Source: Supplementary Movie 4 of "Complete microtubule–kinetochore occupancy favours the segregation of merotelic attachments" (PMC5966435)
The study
The authors ask why each human kinetochore binds many microtubules. They treat cultured non-cancerous human retinal pigment epithelial cells (hTert-RPE1) with low, sub-cytotoxic doses of BAL27862, a microtubule-targeting agent that blocks microtubule growth, and examine the spindle, kinetochores and mitosis.

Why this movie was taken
It is the drug-treated example, paired with a DMSO control movie, from the mitotic timing experiments. The live cell expresses H2B-mCherry (chromosomes, red) and EB3-eGFP (microtubule marker, green) and is in 12 nM BAL27862, added at the start of imaging. Wide-field microscope, 40x objective, z-stacks with 2 µm steps; how the stack is displayed is not stated. Single merged panel, one image every 3 min, 10 frames, printed clock (h:min:s) from -00:06:00 to 00:21:00. The movie description does not define time zero; the paper's related timing graphs use nuclear envelope breakdown or completed chromosome alignment. Scale bar 10 µm.

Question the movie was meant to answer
How do the chromosomes and microtubules of a cell in a low dose of BAL27862 behave over time, and does the cell progress through mitosis?

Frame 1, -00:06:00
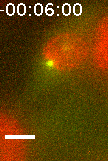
A human RPE1 cell is about to attempt division. Normally its duplicated centrosomes separate and nucleate microtubules to build a bipolar spindle. After nuclear envelope breakdown, these microtubules capture kinetochores, the protein assemblies on each chromosome's centromere. Each human kinetochore binds a bundle of microtubules, and unattached kinetochores hold off anaphase through the spindle checkpoint. BAL27862 at 12 nM should dampen microtubule growth without abolishing it, testing whether a weakened microtubule supply still lets chromosomes align and the cell progress.

The cell appears to be in late G2 or prophase, with its envelope probably still intact: H2B fills a smooth-edged oval nucleus, and no separate condensed chromosomes are resolved, though noise and wide-field blur could hide early condensation. EB3, which binds growing microtubule ends, concentrates in one intense focus against the nuclear edge, with fainter signal spreading into the cytoplasm. This is most likely a centrosome, so microtubules are still growing there despite the drug, and its strength fits the rise in nucleation known before mitosis. A weaker EB3 patch over the nucleus may be the second centrosome, out of focus above or below it; alternatively, both centrosomes remain unseparated within the bright focus. The neighbouring nuclei carry stronger H2B signal, probably reflecting different expression levels.

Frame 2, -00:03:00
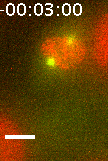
The cell is advancing through prophase, with two centrosomes now setting up the future spindle poles on opposite sides of the chromatin. The weaker EB3 patch has become a distinct focus near the far nuclear edge, which supports the second-centrosome reading and makes an unseparated pair unlikely. The projected distance between the foci has grown from about 7 to 9.5 µm, mostly because the weaker one shifted. In RPE1 cells, kinesin-5 and dynein on the nuclear envelope separate and position centrosomes in prophase (PMC10791920); here the drugged microtubules probably still support such forces, although nuclear rotation could contribute.

Both foci hold more EB3 than before, consistent with mitotic kinases boosting microtubule nucleation, though refocusing could explain part of the gain, especially at the weaker one. H2B is brighter and patchier inside a nucleus of about the same size, suggesting that chromosomes are condensing without the nucleus having clearly contracted. The outline is still broadly rounded, with a possible dent beside the stronger centrosome; centrosomes are known to indent the envelope before it breaks. The poles remain at the chromatin's margin, so envelope breakdown is probably close, but without an envelope marker its timing cannot be fixed.

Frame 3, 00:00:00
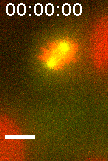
The nuclear envelope has very probably broken down in these three minutes, and the cell has entered prometaphase. The chromatin has lost its smooth oval outline and become a brighter, more compact mass with ragged projections, probably chromosome arms, while strong EB3 signal now bridges the two centrosomes through the chromosome region. Time zero therefore fits envelope breakdown, not completed alignment. Growing microtubules have rapidly built a bipolar spindle despite BAL27862, so this dose leaves enough growth for spindle assembly.

The weaker centrosome now nearly matches its partner in EB3, consistent with a surge of nucleation as cytoplasmic tubulin and spindle factors reach the chromatin, although refocusing may contribute. The poles have drawn closer, from about 9.5 to 7 µm in projection; inward forces from the new interpolar connections, spindle tilt or drug-limited microtubule length could explain this. H2B flanks the spindle on both sides with no plate across it, so chromosomes are not yet aligned; individual kinetochore attachments cannot be resolved.

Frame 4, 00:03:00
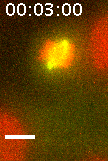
The cell is widening its bipolar spindle and has at most begun to gather its chromosomes between the poles, so this is early prometaphase. EB3 now fills a broad, barrel-like body, about 7 µm across, where a narrower bridge lay before, while the polar foci have shrunk. Growing plus ends are therefore spread through the spindle, probably as more microtubules form around the chromatin and on existing ones. The poles have moved apart again, from about 7 to 8.5 µm in projection, which argues against a lasting drug-imposed collapse. Kinesin-5 sliding probably pushes them outward, though a change in spindle tilt could contribute. The spindle is nevertheless short: in the paired DMSO cell the poles are already about 14 µm apart three minutes after time zero, so dampened growth may be slowing elongation here.

The initially stronger pole now stands largely clear of H2B, while the other still sits within the chromatin's edge. H2B lies mostly between them and extends sideways beyond the spindle, but the mass covers about the same area as before and has narrowed little along the pole axis. Kinetochore motors and chromosome-arm forces could be starting to move chromosomes inward. The mass is still too broad to be a metaphase plate, and attachments remain unresolved.

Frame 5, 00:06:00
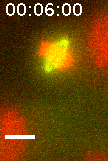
The cell is drawing its chromosomes into a band across the spindle's middle, so congression is well advanced six minutes after probable envelope breakdown. H2B has narrowed along the pole-to-pole axis and now forms a rough band, with its two ends protruding beyond the sides of the spindle. Both EB3-marked poles now stand clear of it. Kinesins such as CENP-E and chromosome-arm motors probably push chromosomes inward while paired kinetochores gain opposing attachments, so the drug-weakened microtubules still support this movement.

The spindle has lengthened from about 8.5 to 10 µm in projection, further against drug-driven collapse, although reduced tilt could contribute. It remains shorter than the roughly 13 µm of the paired DMSO cell at the same time, which already has a straight, narrow plate. Dampened growth may therefore be slowing spindle lengthening and alignment, though with one cell of each, ordinary variation or tilt could explain the gap. EB3 remains strong throughout the spindle body. The band is still thick and uneven, so alignment is probably incomplete. No sister chromatids have separated, and the number of microtubules per kinetochore cannot be judged here.

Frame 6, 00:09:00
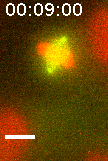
The cell is tightening its chromosomes into a metaphase-like plate, so alignment is nearing completion about nine minutes after probable envelope breakdown. The H2B band now crosses the spindle at close to a right angle to the pole axis, with smoother, more sharply bounded ends, and no chromosomes are resolved near either pole. Chromosomes probably now sit between opposing kinetochore pulls, with chromosome-arm motors helping to centre them. BAL27862 at this dose therefore has not blocked bulk congression, though blur could hide a few unaligned chromosomes.

The spindle is becoming more tapered, its EB3 narrowing from the plate toward two smaller polar foci. This fits motors such as dynein gathering microtubule minus ends at the poles, although focus could contribute. Pole separation rises only slightly, from about 10 to 11 µm in projection, so elongation is slowing. The sister chromatids remain together, as expected while the spindle checkpoint is unsatisfied or anaphase is only being prepared.

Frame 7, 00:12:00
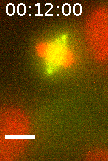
The cell is holding a metaphase-like state, with little net change over these three minutes. H2B remains in one transverse band of similar length and thickness, with no split along the pole axis, so the sister chromatids have not visibly separated. The spindle is probably near force balance: kinesin-5 pushing outward is matched by inward forces, including tension across paired kinetochores, even with microtubule growth dampened. Pole separation is only about 0.5 to 1 µm greater in projection, too little to distinguish growth from a small tilt.

EB3 still fills the spindle between the two poles and looks slightly stronger around the plate, suggesting that microtubule growth persists there, although focus could account for the difference. The checkpoint may still be sensing a few unattached kinetochores, or it may already be satisfied while securin and cyclin B are being degraded; neither marker can tell. The paired DMSO cell also still holds its chromosomes in one plate at this clock time, so 12 minutes without separation is no sign of a drug-induced delay.

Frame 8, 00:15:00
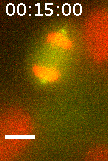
The cell has entered anaphase: its sister chromatids have separated and moved apart as two compact H2B masses, already about 12 µm apart centre to centre. Enough kinetochores must have attached to satisfy the spindle checkpoint, letting APC/C destroy securin and cyclin B so that separase could cut cohesin. The 12-minute plate was therefore probably close to anaphase onset rather than arrested.

Both parts of anaphase contribute. Each chromatid set now lies about 3 µm from its pole, roughly half its earlier distance, as expected when kinetochore microtubules shorten. The poles have moved from about 12 to 18 µm apart in projection, too much for tilt alone to explain easily. That is at least 2 µm/min, close to the 2.4 µm/min reported for early anaphase in untreated RPE1 cells, where EG5 and KIF4A sliding midzone microtubules is the main drive (PMC8098747); the same probably holds here, with cortical dynein expected to matter mostly later.

EB3 has weakened at the poles and spread diffusely between the chromatids, suggesting fewer growing ends in a reorganising spindle, perhaps forming the midzone. No lagging chromosome is resolved, though blur could hide one. BAL27862 at this dose has not prevented or obviously delayed anaphase here: the paired DMSO cell also separates its chromatids between 12 and 15 minutes.

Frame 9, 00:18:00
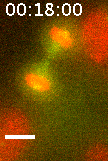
The cell is moving from late anaphase into cytokinesis. The chromatid sets have separated further, from about 12 to 17 µm between centres, but this 5 µm gain is well below the previous interval's. The poles, now faint EB3 spots overlapping the outer chromatin, have spread only from about 18 to 20 µm in projection. Both kinetochore-microtubule shortening and spindle elongation therefore probably continued, although pole positions are less certain.

The broad EB3 signal between the sets has become an hourglass, strongest near each set's inner face and pinched midway from about 10 to 4 µm across. Diffuse EB3 in the cytoplasm now outlines two rounded bodies that meet at this waist, so the cell itself is being cleaved. PRC1 and kinesins are probably bundling the central spindle while a RhoA-driven actomyosin ring constricts around it; without a membrane marker, the furrow is inferred. EB3 there suggests continuing microtubule growth despite BAL27862.

The H2B masses keep nearly the same size, so no further chromatin compaction is evident. No chromatin bridge or lagging chromosome is resolved, so segregation appears clean at this resolution.

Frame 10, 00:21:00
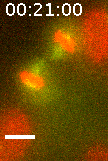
The cell has finished moving its chromosomes and is now in telophase or late cytokinesis. The chromatid sets stay about 17 µm apart between centres and the faint EB3 spots at their outer faces remain about 20 µm apart, so anaphase movement has essentially stopped. The line joining the sets has turned by roughly 12°, probably as the daughters reposition.

EB3 between them is now clearly divided into two tufts, each against a set's inner face, as the pinch of the hourglass has dimmed further into a gap. Furrow ingression has probably squeezed the central spindle toward a midbody, with microtubule growth persisting on either side; a thin bridge may be too faint to detect, so abscission cannot be inferred. The H2B masses keep their size and remain compact, without visible nuclear re-expansion.

At 12 nM BAL27862, this cell therefore aligned its chromosomes, at least in bulk, entered anaphase between 12 and 15 minutes, and separated two sets without resolved laggards. Subtler attachment defects could go undetected.

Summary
A dividing cell uses growing microtubules to build a bipolar spindle, attach kinetochores from opposite sides and, once the checkpoint is satisfied, separate sister chromatids. In this cell, EB3 marked one strong and one weak centrosome beside a nucleus that was probably intact at -6 min. Chromatin brightened and became patchier, and by 0 min, probable envelope breakdown, EB3 joined the two poles through it. The spindle broadened and lengthened from 3 min, and H2B gathered into a rough band by 6 min and a metaphase-like plate by 9 min. Little changed at 12 min. By 15 min the chromatids had separated into two sets about 12 µm apart while the poles spread from about 12 to 18 µm, so chromatid-to-pole movement and spindle elongation both contributed. By 18 min the sets were 17 µm apart, EB3 between them was pinched and the cytoplasm formed two bodies. By 21 min EB3 was clearly divided into two tufts, fitting late cytokinesis. Abscission and nuclear reformation were not seen.

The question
The movie answers this clearly for one cell: in 12 nM BAL27862 it progressed through mitosis. It built a bipolar spindle (0–3 min), aligned its chromosomes at least in bulk (6–12 min), entered anaphase between 12 and 15 min, and separated two sets without resolved laggards (15–21 min). EB3 persisted throughout, so the drug did not abolish microtubule growth. The paired DMSO cell entered anaphase in the same 12–15 min interval and was also pinched by 18 min, so no delay is seen at this resolution. The drugged spindle was shorter, about 9 against 14 µm at 3 min and 12 against 15 µm at 12 min, and its plate formed later: the DMSO cell had a narrow one by 6 min. One cell of each gives no distribution, and tilt or blur could mislead. Kinetochore microtubule number cannot be judged, nor can drug uptake or growth rate at 3 min intervals.

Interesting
1. The poles drew closer at envelope breakdown, from about 9.5 to 7 µm, then separated, whereas the DMSO cell's poles moved apart steadily from 3 to 14 µm between -6 and 3 min. The nucleus may hold centrosomes apart until it breaks down, after which weakly growing microtubules cannot at once keep that spacing; tilt is an alternative. An inward pull by HSET is less likely, since in RPE1 cells its loss shortens spindles and it did not oppose EG5 (PMC9393730). Confidence is low. Tracking poles in three dimensions in many drugged and control cells matched for starting separation would test this.

2. The centrosomes held unequal EB3 at -6 min and nearly matched by 0 min, while the DMSO cell's pair looked equal at -6 min. The older centrosome may mature first, but focus could explain it, and the brightest signal is clipped. Confidence is low. Summed z-stack intensity with a mother-centriole marker and γ-tubulin would distinguish these.

3. The chromatid sets separated by about 12 µm within at most 3 min, with poles spreading 5.5 to 6 µm, despite dampened growth. The DMSO sets were already 17.5 µm apart at 15 min and 21 µm at 21 min, against 17 µm here, so the drugged cell separated them less far; a later start within the interval could explain only the early gap. Kinetochore-microtubule shortening needs no growth, while elongation may rely on sliding and on the growth suggested by midzone EB3. The movement is clear; the mechanism is uncertain. Imaging every few seconds with kinetochore and pole markers across doses, plus KIF4A depletion with EG5 inhibition, which blocks elongation in RPE1 cells (PMC8098747), would test it.

